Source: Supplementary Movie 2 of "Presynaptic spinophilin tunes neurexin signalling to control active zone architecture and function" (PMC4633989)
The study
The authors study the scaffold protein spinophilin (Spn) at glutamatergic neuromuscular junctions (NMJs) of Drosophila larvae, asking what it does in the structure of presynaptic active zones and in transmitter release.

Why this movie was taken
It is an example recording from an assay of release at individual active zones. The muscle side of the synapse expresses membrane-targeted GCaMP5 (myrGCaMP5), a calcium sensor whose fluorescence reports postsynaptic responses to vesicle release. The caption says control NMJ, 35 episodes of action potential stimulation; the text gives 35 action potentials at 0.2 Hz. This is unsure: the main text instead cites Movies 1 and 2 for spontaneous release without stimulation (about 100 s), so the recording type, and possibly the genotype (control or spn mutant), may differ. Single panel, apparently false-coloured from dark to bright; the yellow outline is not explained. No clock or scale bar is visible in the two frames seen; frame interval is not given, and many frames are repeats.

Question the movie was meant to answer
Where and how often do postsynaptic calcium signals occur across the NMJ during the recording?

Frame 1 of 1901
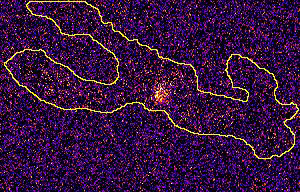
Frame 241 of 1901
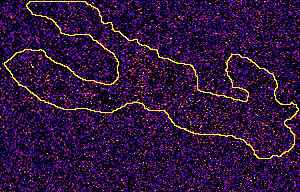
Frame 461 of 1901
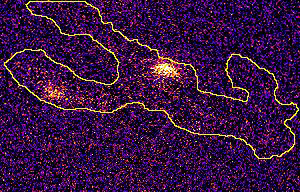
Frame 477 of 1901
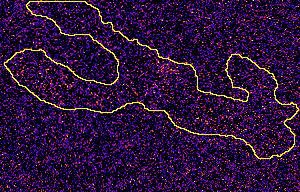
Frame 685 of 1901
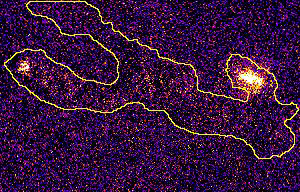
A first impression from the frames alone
The caption appears not to match the recording: this is probably spontaneous release at a spinophilin mutant junction. In the frames, myrGCaMP5 responses occur at one or a few sites with staggered onsets, and the whole junction never brightens together. The notes report no rhythm every 100 frames, an outline identical to that of the stimulated film labelled spinophilin mutant, and the same length as the control's 98 s spontaneous recording. An action potential invading the terminal should start many sites together. The inference is that both the recording type and the genotype in the caption are wrong. Anyone reusing the movie as control evoked data would then get a wrong release rate and a wrong genotype comparison.

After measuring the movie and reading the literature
An unstimulated synapse film captioned as stimulated
The film captioned as a stimulated normal fly synapse shows unstimulated release at the same junction as the stimulated film captioned as mutant; a swap with Movie 3's caption is the simplest cause, but the genotype is untested and one activity comparison points the other way.

What could not be tested comes first. There is no stimulus log, raw file or genotype record here, and the one indirect genotype test disagrees with the first reader.

An action potential makes a few of a fly motor terminal's many active zones release together, shortly after the stimulus. Spontaneous release has no such clock. So a film of postsynaptic GCaMP flashes can be sorted by asking whether flashes keep time with the stimulator, here every 100 frames.

Two of four films do. In Movies 3 and 4, onsets gather at about frame 41 of each 100, in 34 of 34 analysed episodes, with about 4 and 5.6 extra sites per stimulus. Movie 2, captioned as stimulated control, does not: R=0.06, p=0.53, 0.09 extra site per stimulus, Poisson-like coincidences. It behaves like Movie 1, captioned spontaneous. No other period appears, including one for shortened spliced episodes. The test would have found two locked sites per stimulus in 99% of trials, but one in only 37%. Length adds support: Movie 2 holds 19 stimulus periods, the evoked films 35.

The junction is also clear. Movie 2's outline is pixel-identical to Movie 4's, and Movie 1's to Movie 3's. Flash maps agree without using the outline: 0.82 for 2 with 4, 0.87 for 1 with 3, at most 0.15 in all four cross-pairs. A texture test failed for the 1/3 pair. The Methods explain the pairing, since each evoked recording was registered to its spontaneous one.

The main text is therefore right to call Movies 1 and 2 spontaneous and 3 and 4 evoked, and the legend list is wrong for 2 of 4 movies. Exchanging the captions of 2 and 3 repairs everything at once, and would make Movie 2 the spinophilin mutant. That step is inference. The paper reports that mutants release less on stimulation while spontaneous release per zone is unchanged. Yet the evoked-to-spontaneous ratio is higher at junction 2/4 (2.92) than at 1/3 (1.80), and higher at 6 of 6 thresholds, though the gap shrinks to 1.67 vs 1.43; spontaneous density is lower too. With one junction per label and no active-zone map, this is weak, but it points the wrong way. I put the mutant reading at about 0.75. Supplementary Fig. 10 does not settle it.

So the recording type is wrong in the caption, and at least one genotype label among the paired films must be wrong, because 2 and 4, and 1 and 3, are each one junction with two captions. The error is editorial, holds for these four films only, and does not test Fig. 7. One search found no correction.

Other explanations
1. Evoked control film with failures or low release: cannot hold 35 stimuli, outline is not the captioned control's. Phase alone would miss responses below about 1 site per stimulus, but Movies 3 and 4 show 4-5.6. <1%.
2. Shortened, spliced episodes: z=0.11 at 1901/35. <1%.
3. Outline copied from another junction: events themselves fit 2/4 (r 0.82). <1%.
4. Genotypes reversed: junction 2/4 is control, 1/3 is Spn, so Movie 2's genotype label is right and only its recording type is wrong; then the genotypes of 1 and 4 are wrong. The activity ratio and density favour this; against it, it needs more than one transposition. The text gives no genotype per movie, so it does not exclude this. About 25%.

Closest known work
PMC4633989 (opened, nearest): its text already gives the right recording type of Movies 1-4. Left as new: the pixel proof, the legend conflict, the 2=4 and 1=3 junction pairing, and the resulting doubt about genotype labels.
PMC10030884 (passages): same protocol later (100 s spontaneous, then 36 APs at 0.2 Hz); nothing on these captions in passages read.
PMC9846329 (passages): review of spontaneous and evoked release at single AZs, spontaneous near Poisson apart from hot spots; nothing on these captions in passages read.

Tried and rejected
Duplicate frames: 0 of 475 consecutive decoded pairs in Movie 2; skipped frames untested.
Two outline masks failed, rebuilt in a check.
Quiet-fluorescence texture: failed for the 1/3 pair.
Evoked rate per area for genotype: 3.92 vs 3.64 (threshold 100) overlapping, 3.18 vs 2.16 (threshold 150) lower in Movie 4; threshold-dependent, so replaced by the evoked/spontaneous ratio, which came out against.
Frame 981: 5 onsets in one sampled frame, more than Poisson expects, phase 81, with dark and bright patches; 1 frame of 475, cause untested, perhaps movement.
First reader's premise that the whole junction brightens: evoked films show about 4-6 extra sites per stimulus, at most 7-8 in one sampled frame.

